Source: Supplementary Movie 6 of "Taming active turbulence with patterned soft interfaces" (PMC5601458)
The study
The authors work in vitro, without cells. Microtubules (bovine brain tubulin), bundled by polyethylene glycol and driven by clusters of Drosophila kinesin-1 with ATP, form a thin self-driven layer, an "active nematic", at a water/oil interface. They ask how its flow depends on the oil beneath it. Here the oil is the smectic-A liquid crystal 8CB, whose viscosity depends on direction and which forms circular domains of many sizes, called toroidal focal conic domains.

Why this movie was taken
To follow passive particles in the system. The image appears to be confocal reflection (greyscale), showing the liquid-crystal interface with one large domain in the centre and others around it; the fluorescent microtubules are not shown. Small dark spots are particles; the authors seeded 1.7 µm polystyrene beads, and some particles can adsorb to the interface. Coloured dots seem to mark tracked particles, but the colour code is not given. Single panel; printed clock 00:00 to 06:39 (min:sec), roughly 1 s per distinct frame. Scale bar 50 µm.

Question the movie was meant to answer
Do the particles move over the domain, and if so, along what paths and how does their speed vary with time?

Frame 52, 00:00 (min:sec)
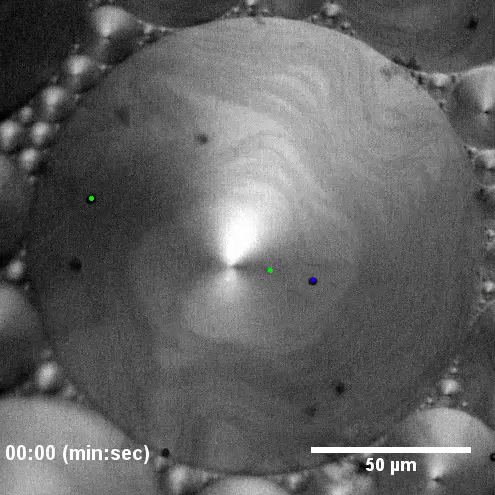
Kinesin-1 clusters drive this layer: each cluster bridges neighbouring microtubules in a PEG-packed bundle and, burning ATP, walks along both, so filaments of opposite polarity slide apart. The bundles extend, buckle and break, stirring the water above and dragging the oil below. That oil resists unevenly. In smectic-A 8CB, molecules slide easily within a layer but hardly across layers. In toroidal focal conic domains, the layers are known to meet the interface as concentric rings, so shear should be easiest around the centre and hardest along the radius.

Here one domain, about 140 µm across, dominates, with smaller domains packed into the gaps at its rim. Bright and dark sectors converge on a point that lies about 10 µm from the middle of the outline; they fit molecules arranged radially around an off-centre defect, if the optics (the movie's title card says brightfield) are sensitive to orientation. Three marked particles sit about 12, 26 and 49 µm from that defect, among several unmarked dark particles. They serve as passive reporters of flow, since the microtubules are not labelled here. The movie tests whether motor-driven flow carries them, whether their paths follow the rings, and whether their speed is steady. The faint curved bands are probably microtubule bundles: in the study's paired reflection and fluorescence movie, similar bands run along the labelled bundles. Here they are folded in places. A single frame cannot yet show motion.

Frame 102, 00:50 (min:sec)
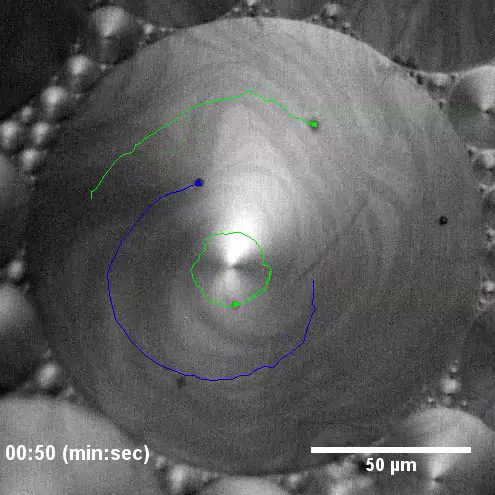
The motor-driven layer turns as a single vortex over the domain and spins faster as it aligns. The bands, probably bundles, are folded until about 00:10 and have wound into arcs along the smectic rings by 00:30–00:50. All three marked particles circle the defect clockwise, the direction in which the layers should resist least. The inner one completes about one and a quarter turns at a nearly constant 12 µm radius, quickening from about 7 to 10°/s (1.4 to 2 µm/s). The middle one covers about 240°, the outer one about 95°. Mean angular speed therefore falls outward (about 9, 5 and 2°/s), so the layer shears internally; neither it nor the domain is simply rotating as a rigid disc.

The rings guide the flow imperfectly: the middle particle drifts from 26 to nearly 39 µm and back to 28 µm. Radial motion is probably hindered but not forbidden, with extending or buckling bundles deflecting it. The bands move and rearrange with the flow, which favours bundles over fixed interface texture. Such one-way circulation could come from orbiting +1/2 defects, which cannot be resolved here.

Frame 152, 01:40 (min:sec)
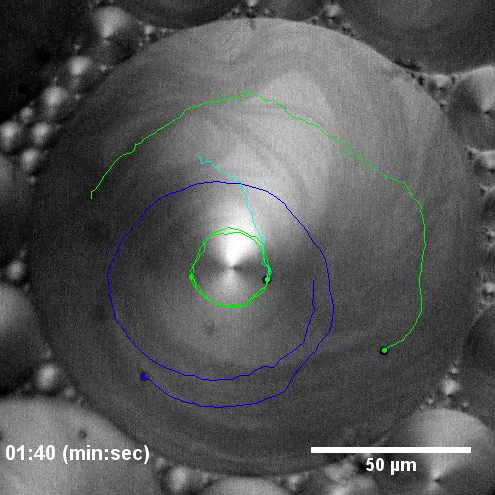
The vortex still turns clockwise but passes through a bout of buckling and exchanges material across the smectic rings. The outer bands, concentric at 00:50, bend into sharp zigzags near the rim at about 01:10–01:22, then sweep back into spiral arcs by 01:40. The inner particle keeps its 12 µm orbit, but its rate eases from about 10 to 8.5–9°/s, so its earlier quickening did not continue. A newly tracked particle crosses from 37 to 11–12 µm in about 25 s, meeting that orbit at 01:40, its angular speed rising from about 2 to over 10°/s. Meanwhile the middle particle spirals from 28 to 44 µm, peaking near 3.4 µm/s before slowing to 2.4, and another is carried out from 41 to 63 µm, reaching the rim as the zigzags form.

High radial resistance thus biases the flow without sealing off the rings. Probably bundles aligned along the rings extend, buckle in the bend instability known for active nematics, and sweep particles inward or outward. The outer particle's speed varies too, rising to about 2.7 µm/s and falling to 1.3, as expected from intermittent buckling or rim drag.

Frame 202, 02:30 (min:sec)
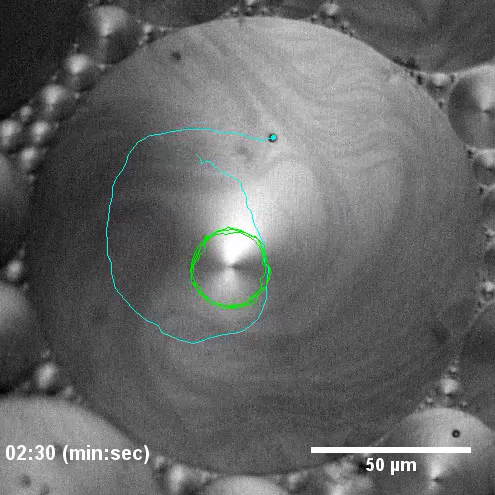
The vortex keeps turning clockwise but now throws material outward and off the domain. The particle that had come in to the 12 µm orbit at once spirals out again to about 49 µm, then back to 42, while the first inner particle retraces its ring, slowing from about 10 to 7°/s by 02:20. The spiralling particle quickens from about 3 to nearly 4 µm/s, then drops to roughly 2.3 and partly recovers. The outer particle speeds up as it crosses to the rim and disappears there, which weakens rim drag as an explanation for its slowing. Another particle also exits.

The spiralling particle overtakes the middle one and passes outside it, so flow is unsteady or they ride at different depths. The middle particle blurs before its track ends, suggesting it left the focal plane, not that it stopped.

The faint bands, concentric until about 02:02, begin to fold by 02:10 and cross the rings in spiral arms by 02:23–02:28, a little over a minute after the previous folding. If they are microtubule bundles, kinesin-driven extension has probably buckled the aligned layer, briefly trading circulation for radial flow, and the slower inner orbit suggests the disturbance reaches the core.

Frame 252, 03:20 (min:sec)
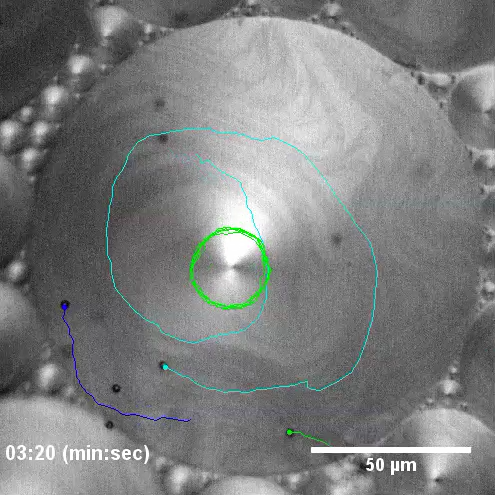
The vortex goes through a cycle of alignment and buckling, and particle speed changes with it. The faint bands, probably microtubule bundles, recover from the fold at 02:30 through spiral arcs and lie concentric from about 02:47 to 03:05. They undulate from about 03:10 and are strongly folded again by 03:20, roughly a minute after the last folding began. As the bands wind in, the inner particle's 12 µm orbit quickens from about 8 to 10°/s. The spiralling particle moves at about 3 µm/s, rises past 4 while the bands realign, then drops to about 2 from roughly 02:55. It is near 40 µm both at 02:38 and after 03:03, so radius alone cannot explain the slowing. That slowing comes some 10–15 s before the bands visibly fold, so folding did not cause it; perhaps drive in the outer layer fails first, or the particle crossed into slower flow. Kinesin-driven extension of circularly aligned bundles probably powers fast circulation until bending redirects the stress radially.

The fold starts in the outer layer and has not yet visibly deformed the core. Near the rim, another particle circulates clockwise, slowing from 2 to 1–1.2 µm/s, which partly revives rim drag. A newly tracked one drifts inward from 64 to 55 µm, so exchange runs both ways.

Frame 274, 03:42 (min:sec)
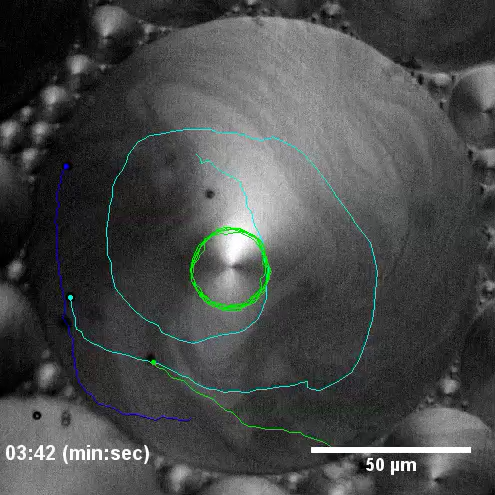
Buckling now spreads through the layer into the core, while the vortex exchanges material in both directions. The bands, folded in the outer layer at 03:20, are strongly disordered there by about 03:30 and by 03:36–03:42 are drawn into stretched loops and streaks that cut across the rings close to the defect. They have not realigned. The 12 µm orbit persists but turns at only about 6°/s between 03:28 and 03:40, against roughly 10°/s around 03:10, so bent bundles probably misdirect the drive even near the centre.

The spiralling particle is carried out from 37 to 51 µm and slows from about 2.2 to 1.5 µm/s, while the newest tracked particle is drawn in from 55 to 39 µm and quickens from 1.3 to 2.7. The two pass nearly the same spot about 20 s apart, the first heading partly outward, the second almost along the rings, so local flow has changed as the folds move.

An unmarked particle sinks inward from 46 to 24 µm at only 1 µm/s, so inflow is not always fast. The rim particle, near 55–60 µm, quickens to about 2.3 µm/s, then slows to 1.3. Speeds thus rise in one place and fall in another while the folds are deep.

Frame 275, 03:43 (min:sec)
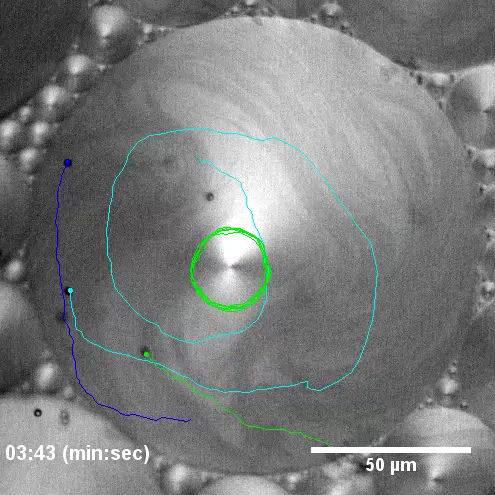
The vortex carries on in this one-second step, still deeply folded. The whole field brightens at once, neighbouring domains included; brightness jumps like this from frame to frame throughout the recording, so it is an imaging change, not reorganisation of the layer. The bands stand out better and still cut across the smectic rings near the core, so the layer has not yet realigned.

Three tracked particles keep moving clockwise, almost along the rings: roughly 3 µm/s at 38 µm from the centre, 2 at 51 and 1.3 near 61. This outward slowing fits drag from the domain's rim, though one step is a rough measure because the markers sit slightly off the particles. The unmarked particle moves about 1 µm inward, from 24 to 23 µm, with little circling, as folded bundles that cross the rings would allow.

The 12 µm orbit is still occupied: its marker, hard to see against its own trace, advances along it in this step.

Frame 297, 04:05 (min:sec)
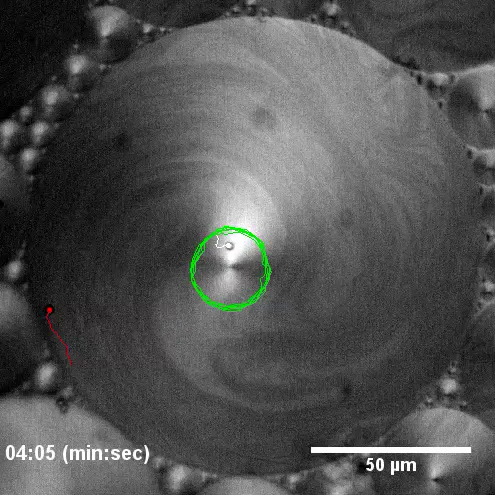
The vortex winds itself back up, drawing one particle into its core and admitting another across the rim. The bands, S-shaped across the core at about 03:46–03:56, sweep into spiral arms and are becoming concentric by 04:05; a hooked band left in one sector looks like the last of that S rather than a new fold. Such a pattern would fit two +1/2 defects circling each other, though they cannot be resolved here.

The 12 µm orbit quickens with this winding, from about 6 to 9–10°/s, as expected if aligned, extending bundles power circulation. The unmarked particle sinks from 23 to 6.5 µm, at about 0.9 µm/s until 03:54, then turns clockwise around the centre at only about 0.7 µm/s. Such steady inward travel could reflect either attraction to the focal conic's defect core or inward flow; this movie cannot yet tell. The two nearly meet around 03:54 yet move differently, so they may ride at different depths.

A particle from the neighbouring domain crosses the rim and joins the clockwise flow at about 1.6 µm/s. Two others blur where their tracks end, suggesting defocus, not arrest.

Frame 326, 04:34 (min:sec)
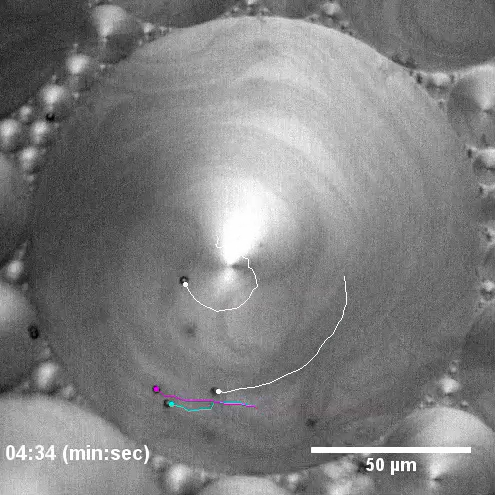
The vortex reaches its best alignment, and its core turns almost as one piece. The hooked band winds in and the layer is concentric by 04:15–04:30; ripples reappear in one outer sector only from about 04:33. Bands 13–28 µm from the defect now sweep round at about 12°/s, roughly twice their rate while folded. The particle I thought might be trapped stays about 5 µm from the centre until 04:15, then spirals out to about 15 µm. Its speed climbs from 0.9 to 2.4 µm/s while its angular speed stays near 8–10°/s. Its slowness near the centre thus probably reflects small radius, and its escape argues against lasting capture by the defect core. The 12 µm orbit's track ends by 04:16, but a faint, defocused particle goes on round the same orbit at about 10–12°/s.

Farther out, the layer shears. A touching pair near 43 µm separates, reaching almost 7 µm by 04:34, the inner member leading at 2.6 µm/s against 2.0. A particle near 38 µm quickens from 2.5 to 3.4 µm/s with little radius change, so the drive itself varies. The rim particle moves at about 2.6 µm/s, slows to 1.4 and leaves the domain.

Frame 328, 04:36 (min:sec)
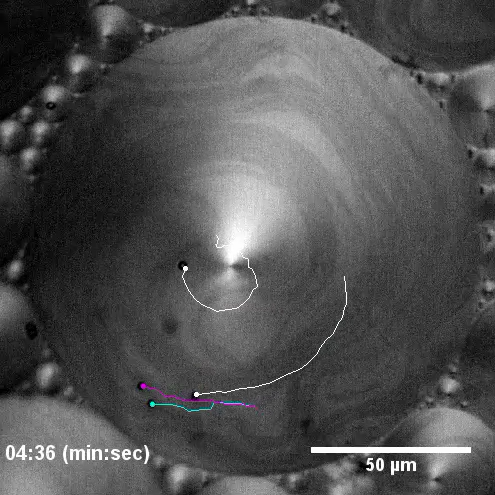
The vortex keeps its rotating core while pushing material outward in one sector. The tracked core particle holds near 15 µm and turns at about 8–9°/s. An unmarked, defocused particle near 26 µm turns at roughly 6°/s, one near 41 µm at 4.6 and the former touching pair at 2.4–3. Shear therefore begins beyond the core, and if the defocused particle rides above the interface, the bundles also drag the overlying water.

Outside the core, these four neighbours all move outward by about 1.5–3 µm while circling. Such a shared shift points to a local jet, probably from extending or bending bundles, rather than independent wandering. The pair's separation has stopped growing: the outer member now moves slightly faster (about 2.6 against 2.1 µm/s), so their earlier ordering was temporary, though two seconds is a short test.

Ripples persist in the opposite sector. The dimming spans neighbouring domains, so it probably reflects imaging, not slowing motors.

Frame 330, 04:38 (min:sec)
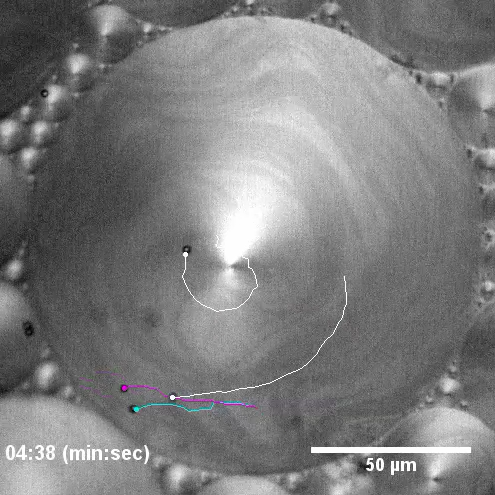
The vortex keeps turning clockwise, but in one outer sector the flow runs almost straight across the smectic rings. The two separating particles and the one following them each move about 3–4 µm outward in two seconds, and the defocused particle moves about 3 µm outward. Just upstream, a blurred particle instead drifts inward from about 55 to 53 µm. Inflow followed by outflow suggests a chord-like stream, or a locally distorted vortex, rather than the purely outward jet I proposed. Bundles straightening or extending there could drive it despite higher resistance across the rings.

The layer still shears. The follower, at 42–45 µm, moves at about 3.7 µm/s, against 2.9 and 2.6 for the pair farther out. The pair separates again, from about 6 to 7.5 µm, so its pause was brief or tracking jitter. The core particle holds near 15 µm at 9–10°/s, apparently untouched by the distortion. Ripples persist opposite, while field-wide brightening again looks like an imaging change.

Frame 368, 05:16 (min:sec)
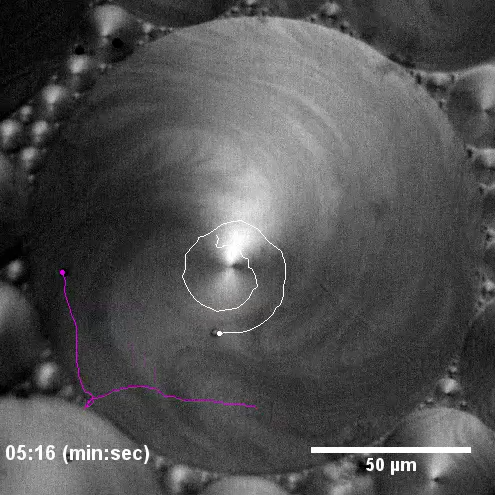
The vortex goes through another cycle of buckling and recovery, probably driven by bundle extension. The bands fold sharply by 04:44. At 04:51–04:57, hairpins and a three-cornered texture resemble +1/2 and −1/2 defects, though unlabelled bands cannot confirm them. The layer is least aligned at about 05:00–05:05; the bands then sweep round as a pinwheel of spiral arms, which by 05:16 are still winding towards the rings.

The outward stream carries one of the separating particles from 51 to about 62 µm, where it nearly stalls against the rim (about 0.2 µm/s from 04:44 to 04:51). It then re-enters clockwise flow, reaching about 2.6 µm/s near 52 µm as the bands realign. Rim drag and lost local alignment could both explain the stall. A companion probably crossed the rim, since an unmarked particle appears in the neighbouring domain.

The core particle spirals from 15 to 21 µm. Its angular speed falls from about 9 to 5–6°/s near 05:00, then rises to about 7 despite its larger radius. The faint particle on the 12 µm orbit slows to about 7–8°/s, and inner bands turn at about half the rate they had at 04:20. Buckling therefore slows the core as well as the outer layer.

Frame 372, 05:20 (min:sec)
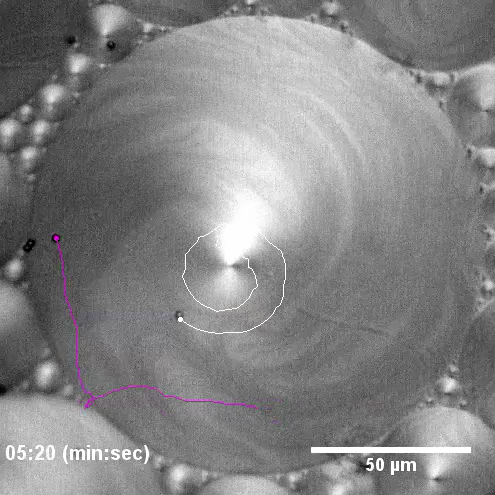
The vortex recovers strongly as the layer realigns. The core particle now circles at about 8°/s, up from about 7 at 05:12–05:16, although it has moved slightly outward, to about 21–22 µm. Its speed is therefore near 3.2 µm/s, which radius alone cannot explain. The outer particle also moves fast, at about 2.7 µm/s, while drifting from 53 to about 55 µm. The bands arc along the rings over much of the domain, so kinesin-driven extension is probably feeding circulation again, with both particles regaining speed after the slowing I linked to buckling. Realignment remains incomplete: a hooked band persists just outside the core, and a thin dark line cuts across the rings in one sector, possibly a crack or early fold.

A dark pair comes up to the rim from the neighbouring domain at about 1 µm/s. Two particles over small domains beyond the rim drift 2–4 µm, differently from each other and against the nearby vortex flow, suggesting that this circulation is confined to the large domain.

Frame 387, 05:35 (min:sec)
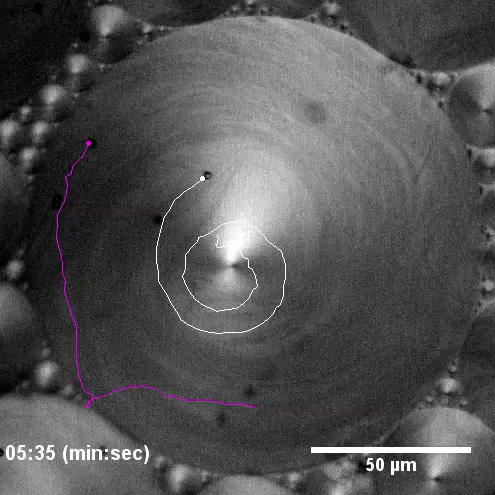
The vortex completes its realignment: the hooked band near the core and the dark cross-cutting line fade, leaving mostly concentric bands by 05:35. The line was probably a transient fold or crack. The core particle turns through about 120°, spiralling from 23 to 29 µm. It holds roughly 3.5 µm/s, so its angular speed eases from 8–9 to about 7°/s. Another particle, sharp enough to follow from 05:30, spirals from 18 to 27 µm, so outward transport persists in an aligned layer and buckling cannot be its only cause.

The outer particle slows to about 2.1 µm/s. The dark pair crosses the rim and turns clockwise, but covers nearly the same place at only about 1 µm/s, perhaps because it rides at another depth or local drive has weakened.

Meanwhile, defocused particles in two sectors move mainly inward with little circling. Overlying water may carry a return flow toward the centre, though their height is unknown. A V-shaped kink near one side could mark the next buckling.

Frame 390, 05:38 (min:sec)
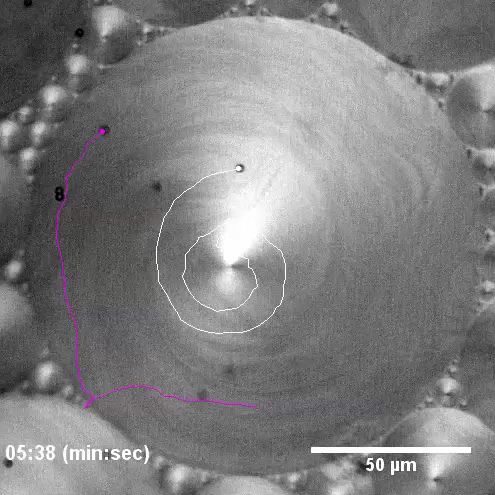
The vortex still turns clockwise, but its flow is uneven, with inflow in one sector and outflow in the next one downstream. Two defocused particles each move inward about 7 µm in three seconds (from 40 to 33 and 48 to 42 µm) while circling at about 3°/s. Farther along the rotation, an unmarked particle spirals out from 27 to 34 µm at roughly 3.4 µm/s, on a wider path than the tracked core particle took through that sector. A distorted, chord-like stream in the layer could explain both, so the return flow in overlying water I suggested is less necessary, although another defocused particle still moves almost straight inward and fades.

The core particle keeps about 3.5 µm/s, almost along the rings, at 29–30.5 µm. Near 58 µm the outer particle moves at 2 µm/s but the dark pair at only 0.9, so radius does not set speed. The bands remain largely concentric and the kink has not sharpened, so new buckling is not yet established.

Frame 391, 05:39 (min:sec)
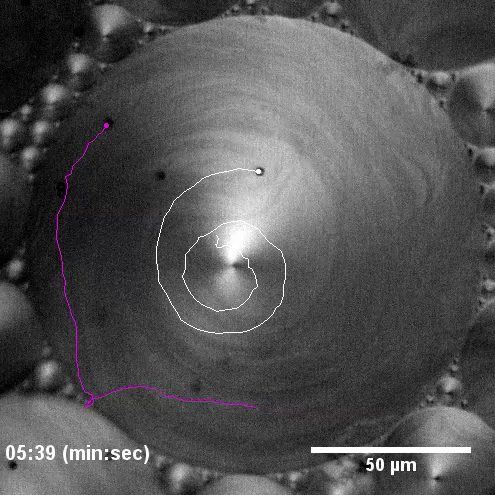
The vortex continues to shear, with the core particle following the smectic rings while other particles cross them. The core particle moves about 6 µm along a ring at 30.5 µm, turning roughly 10° without measurable radial drift. An unmarked particle at 34 µm turns only about 5° and moves out to 36 µm, so flow at similar radii still differs between sectors. Particles upstream, though faint, again seem to drift inward by 2–3 µm, fitting the distorted, chord-like stream.

Six micrometres would mean a jump from 3.5 to 6 µm/s, but the whole-second clock could hide an interval nearer two seconds, so I would not claim a burst of motor-driven flow. The outer particle and dark pair advance only about 2.5 and 1.3 µm.

The bands, probably bundles, remain mostly concentric; the kink persists without clear growth. Dimming extends to neighbouring domains, so it probably reflects imaging rather than weaker motor activity.

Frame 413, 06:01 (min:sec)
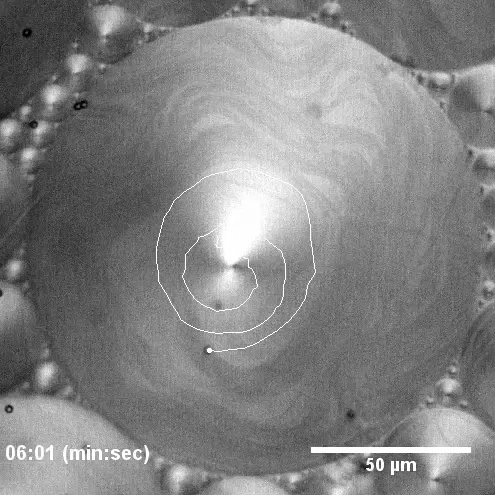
The vortex spins its fastest just before it enters another buckling phase. The bands, probably bundles, start mostly concentric, begin to kink and wave by 05:50–05:54, and are deeply folded across one outer sector by 06:01, about a minute after the last strong folds. The core particle turns half a revolution. It is drawn in from 30.5 to 24.5 µm, then moves out to about 27 µm; its rate climbs from about 6 to 10°/s (4.2 µm/s) by 05:55, then eases to about 8°/s as the folds deepen. A faint particle still on the 12 µm orbit turns at about 12°/s. Alignment thus seems to power the core up to the moment that buckling begins to rob it.

The unmarked particle spirals from 36 to 55 µm, then slows from about 3.5 to 1.7 µm/s beside the folding bands, as expected if bent bundles misdirect the drive. The formerly tracked outer particle keeps moving toward the rim after its track ends and blurs, so it was not arrested. The dark pair nearly stalls at the rim.

On the opposite side, a particle near the rim moves inward and anticlockwise at about 1.5 µm/s, suggesting a local counter-rotating eddy, perhaps coupled to the neighbouring flow. The vortex therefore does not control the whole edge.

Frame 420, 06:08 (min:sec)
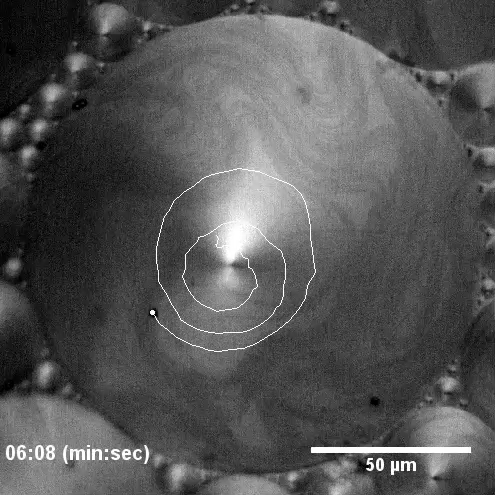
The vortex stays folded and contracts functionally to its inner region, while flow near the edge reverses. The core particle still turns clockwise at 27.5–29 µm, but at about 6°/s rather than 8. Its speed dips from about 3.6 to 2.7 µm/s and recovers to at least 3, so the deepening folds slow the inner flow without stopping it. The faint particle on the 12 µm orbit also slows, from about 12 to 8–10°/s, so the core loses speed along with its surroundings.

Farther out, the unmarked particle beside the folded bands reverses, drifting anticlockwise and outward from about 56 to 58 µm at 0.8 µm/s. The particle near the opposite rim keeps moving anticlockwise, now outward, at about 1.2 µm/s. Two edge sectors thus run against the vortex, probably where bent bundles redirect the motor stress, although the first particle's blur leaves its depth uncertain. The dark pair remains nearly stalled at the rim. The bands show no clear realignment yet.

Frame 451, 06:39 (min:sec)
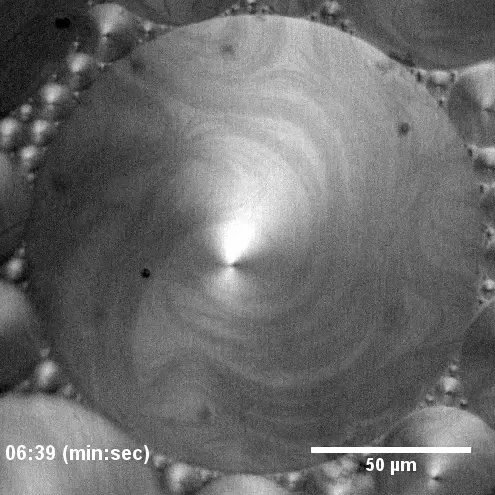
The vortex recovers its alignment, but only after the layer throws out its tracked inner particle and draws another inward. The tracked particle leaves its ring near 30 µm and runs outward across the smectic rings, reaching 61 µm by 06:34. It quickens from about 2.4 to 3.3 µm/s, then slows to 2 near the rim. Its track then ends; a blurred particle near the rim may be it. The heart of the core is not emptied: the faint particle still circles near 12–13 µm until at least 06:33, slow at first (about 5–6°/s) and back to about 9°/s from 06:25.

Meanwhile an unmarked particle spirals in clockwise from about 53 to 27 µm at roughly 2 µm/s, sharpening as it comes into focus. The stalled dark pair slips out of the domain, so its stall was not capture.

The bands are least aligned near 06:12, unfold into broad spiral arcs by 06:29 and largely ring the core by 06:39, though outer folds remain. Particles along one edge, including the one moving anticlockwise before, pause and then move clockwise, so that reversal was temporary. Probably repeated bundle extension and buckling keep breaking a circulation that the smectic rings restore: particles orbit preferentially, but neither radius nor speed stays fixed.

